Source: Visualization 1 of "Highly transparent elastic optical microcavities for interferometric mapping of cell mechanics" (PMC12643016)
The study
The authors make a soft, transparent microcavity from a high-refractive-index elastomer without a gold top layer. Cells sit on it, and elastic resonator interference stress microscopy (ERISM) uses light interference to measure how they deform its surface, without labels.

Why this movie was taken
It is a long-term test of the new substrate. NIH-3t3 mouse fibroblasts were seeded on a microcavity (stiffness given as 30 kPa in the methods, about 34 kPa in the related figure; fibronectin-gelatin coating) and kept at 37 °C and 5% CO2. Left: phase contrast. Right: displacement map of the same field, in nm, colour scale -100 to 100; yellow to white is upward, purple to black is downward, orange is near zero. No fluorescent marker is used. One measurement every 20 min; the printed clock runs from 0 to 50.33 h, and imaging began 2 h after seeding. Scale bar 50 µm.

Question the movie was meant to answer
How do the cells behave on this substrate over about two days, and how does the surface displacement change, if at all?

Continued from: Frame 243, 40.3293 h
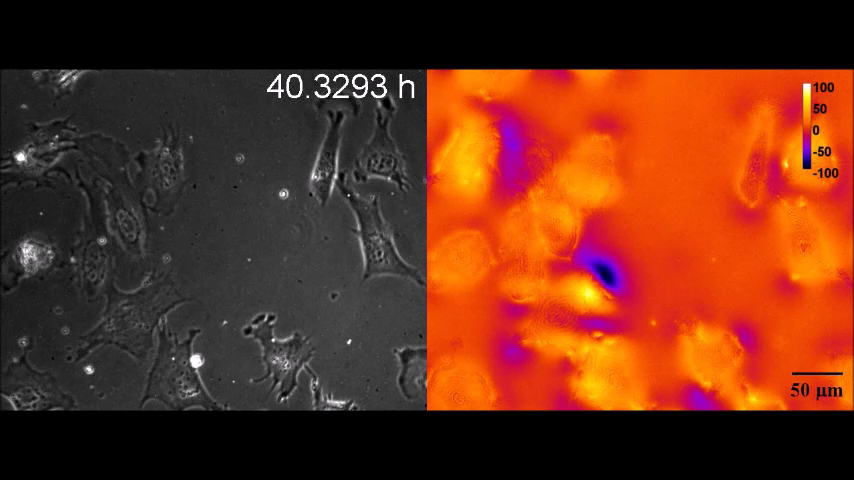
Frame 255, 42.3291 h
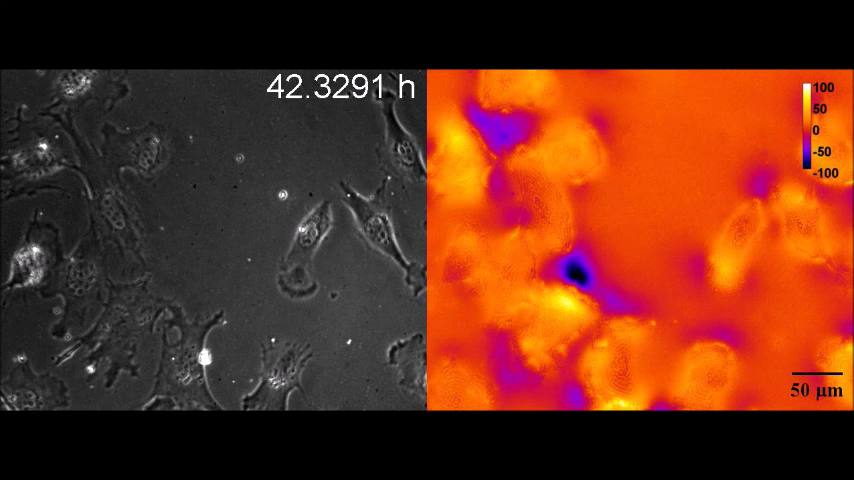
The fibroblast descended from the triangular cell keeps its strongest pull at a margin that moves, so its force probably passes between adhesions or they slide. Its crest peaks at 40.7-41 h, then broadens and weakens. The near-limit dip follows the retreating margin inward by about 30 µm over two hours, and the vacated elastomer flattens. By 42.3 h a shallower arm extends from this dip toward the concave edge of the cell below, where their pulls may add.

The slender right-hand cell reverses. It fans out at its lower end by 41 h, withdraws its long tail over the next 40 minutes and becomes compact behind a crescent lamellipodium. Lift rises beneath it, then shifts to the front as the cell lengthens again, probably because new adhesions engage there. A modest dip forms where its rear tip faces its neighbour's.

Upper left, a cell crawls in and the old trough splits, with its deeper part between three footprints. The lower-right daughters lose their shared dip as one leaves view.

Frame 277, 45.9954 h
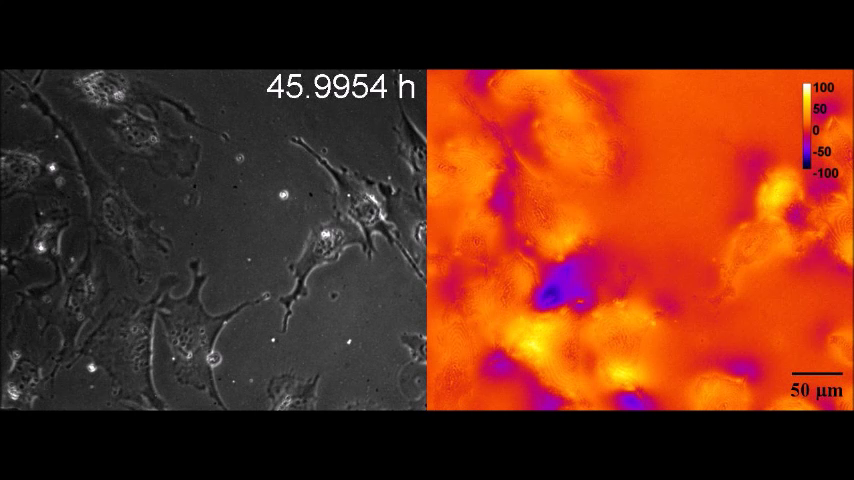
The fibroblasts hand force from one adhesion site to a neighbouring one. The triangular cell's descendant loses its near-limit dip between 43 and 44 h, while the shallow arm toward the cell below becomes a separate dip beside that cell's curved process. The dips then merge, and by 46 h the deepest part lies back toward the descendant. Their footprints have joined into one raised arc, so pulls probably add across this gap. The lower cell's long side process carries almost no dip, again fitting weak traction in slender arms.

The slender right-hand cell gives up its lower front, which thins into a tail by 44 h, and shifts against its neighbour. The neighbour contracts into a compact, many-armed body, with strong lift and flanking dips by 46 h; whether this precedes mitosis is not yet clear.

At the left, the small clump-carrying cell rounds intensely at 44 h over nearly flat elastomer, turns ragged at 44.3 h, and is replaced by two bodies that separate by 45 h, so it very probably divided; one is flattening by 46 h. As it seemed to arise from the rounding near 23 h, it took about 21 h to round again, consistent with a full cell cycle completed on this substrate.

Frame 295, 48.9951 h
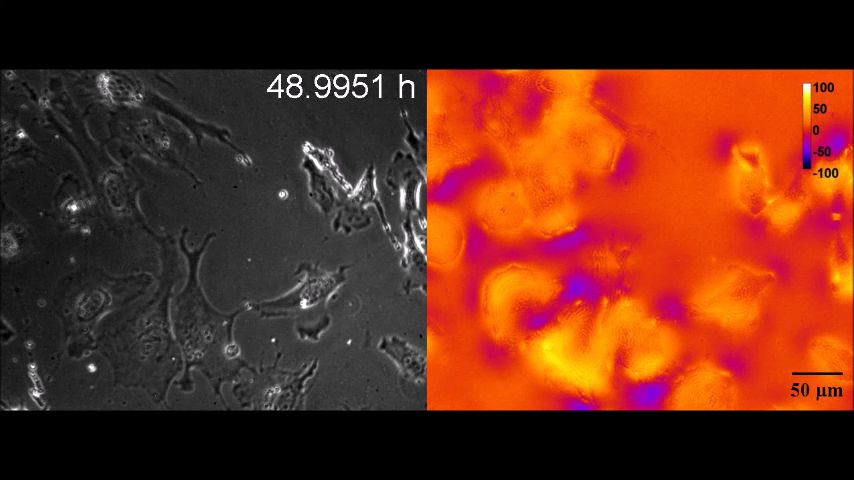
The many-armed fibroblast on the right drops its traction within 20 minutes and enters mitosis, so its compact, strongly pulling state at 46 h came just before rounding. By 46.3 h it is an intensely phase-bright spindle on long retraction fibres and its lift and dips have almost gone. Its neighbour at the field edge loses a strong footprint by 47 h as it rounds too. The first cell's body is lobed by 47 h and flattening, with patchy lift, by 47.3 h; two cells, probably its daughters, then flank a bright junction. The edge cell respreads from 48 h, probably after dividing.

The dip shared by the triangular cell's descendant and its neighbours deepens to about -90 nm at 47-47.3 h, then breaks into shallower dips as the descendant's lower end pulls back and the left-hand cell spreads into the gap. Adhesions there are probably redistributing the load.

The slender cell fans toward the lower cell's arm by 48 h, then narrows back to a thin process, again with little traction.

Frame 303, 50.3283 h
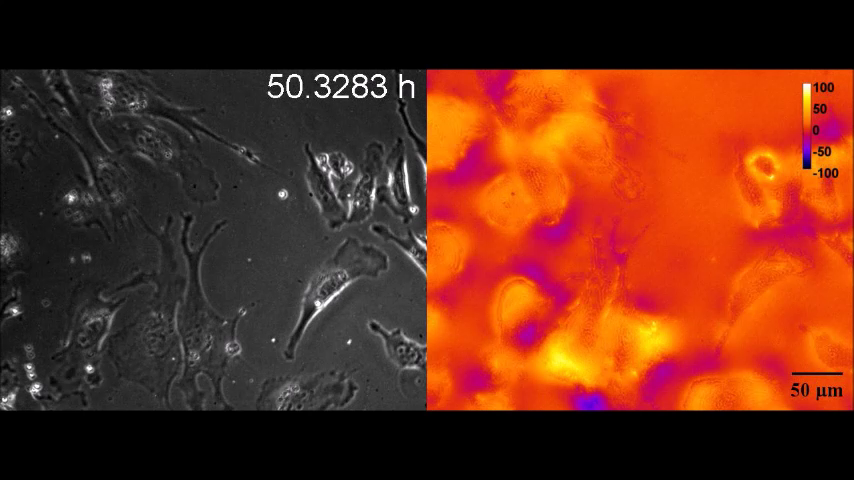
The slender fibroblast reverses again and loses traction. At 49-49.3 h it opens a second lamella on its lower flank, with lift beneath and a modest dip beyond it, while the thin process to the lower cell's arm still holds. By 50 h the process has let go, the dip there has nearly gone, and the lamella is thinning into a tail as the cell fans out the opposite way. At 50.3 h this broad front covers almost flat elastomer, so its new adhesions probably carry little load yet. A spread cell with so little lift also argues that lift does not simply mark cell contact. An upper-left cell does likewise, pushing a rounded lamella out past its old margin as the dip there fades.

The mitotic daughters on the right separate and flatten. One lifts the surface in a ring, and a shallow dip forms below the pair.

The left-hand cell narrows and its footprint shrinks, but the dip in its concave side persists. Below, the dip between neighbours peaks near 49.7 h, then weakens while small crests sharpen, again suggesting redistributed load.

After two days, the cells still migrate, respread after division and pull. Open elastomer stays near zero, so displacement follows current force.

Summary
NIH-3T3 fibroblasts hold the coated elastomer through adhesions and pull inward, probably with actomyosin. This lifts the surface beneath them and dips it at their edges. At 0 h a few cells are still spreading, and only one has strong opposing dips. By 6.3 h cells are polarised and migrating, with dips mainly at their ends. One incoming cell rounds up and leaves at 7-8 h. From about 9 h cells meet, overlap and separate, and repeatedly reverse direction. Dips appear, move and fade within tens of minutes as fronts and tails change, and vacated elastomer flattens.

From about 22 h, several cells round up, lose most of their imprint and respread. Division is clearest at 30.3-31.3, 33.3-34.3 and 37.7-38.7 h. Imprints return within roughly 20-60 min, though sometimes weakly at first. Near-limit dips form at single margins or between neighbours (25.7, 33.3, 40.3 h). By 50.3 h the field is more crowded, through division and immigration, and many footprints adjoin shallower dips.

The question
Most fibroblasts stay adherent, migrate, divide and pull for about two days. A small cell probably born near 23 h rounds again at 44 h, about 21 h later, consistent with a full cell cycle on this substrate. Displacement changes continually: it starts as isolated footprints with dips of tens of nanometres (0 h), reaches the map limit locally (25.7, 33.3, 40.3 h), and becomes widespread but mostly shallower (50.3 h). It follows cells and falls during rounding (30.0-30.3, 33.3, 36.3 h), while open elastomer stays within about 10 nm of zero throughout, so it reports current force without obvious lasting deformation.

The movie answers clearly for behaviour and the pattern of displacement, but only partly for force. It shows one field without a control substrate, the scale saturates, neighbouring pulls merge, and part of the lift may be optical; a spread front over almost flat elastomer (50.3 h) argues that lift is not optical alone.

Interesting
1. Traction falls before rounding finishes (30.0, 33.0 h) and sometimes peaks within about an hour beforehand (29.3, 36.0, 45.7 h). In HeLa and U2OS cells adhesion area already shrinks in G2, hours before mitosis (PMC6122981), and adhesions are dismantled at mitotic entry by CDK1-cyclin B1 acting on kindlin (PMC9106588); a late peak could mean that fewer adhesions carry more load. I am confident of the loss, less of the peak, since some cells divide without one. Test: ERISM with cell-cycle, paxillin and actin reporters, plus cyclin B1 or Wee1 perturbation, because CDK1 inhibition itself removes interphase adhesions (PMC6122981).

2. The deepest dips often lie between neighbours (31.3-34 h) but also at one cell's moving margin (40.3-42.3 h). Mitosis acts as a natural removal test. When the triangular cell rounded, the dip it shared fell from about -78 to -46 nm within 20 min (36.0-36.3 h), as expected if pulls add. Other shared dips outlived a rounding neighbour (about -80 nm at 23 h, -65 nm at 30 h), so one side can dominate. Confidence is moderate for addition, low for cells sensing each other's strain. Test: remove one neighbour by laser, and compare with modelled single-cell fields.

3. Thin processes and slender tips usually carry little dip (6.3, 12.7, 46 h), although a tail tip pulled at 31 h. They may have weak adhesions, or forces too small or local to resolve. Confidence is moderate. Test: image vinculin and myosin alongside higher-resolution traction microscopy.

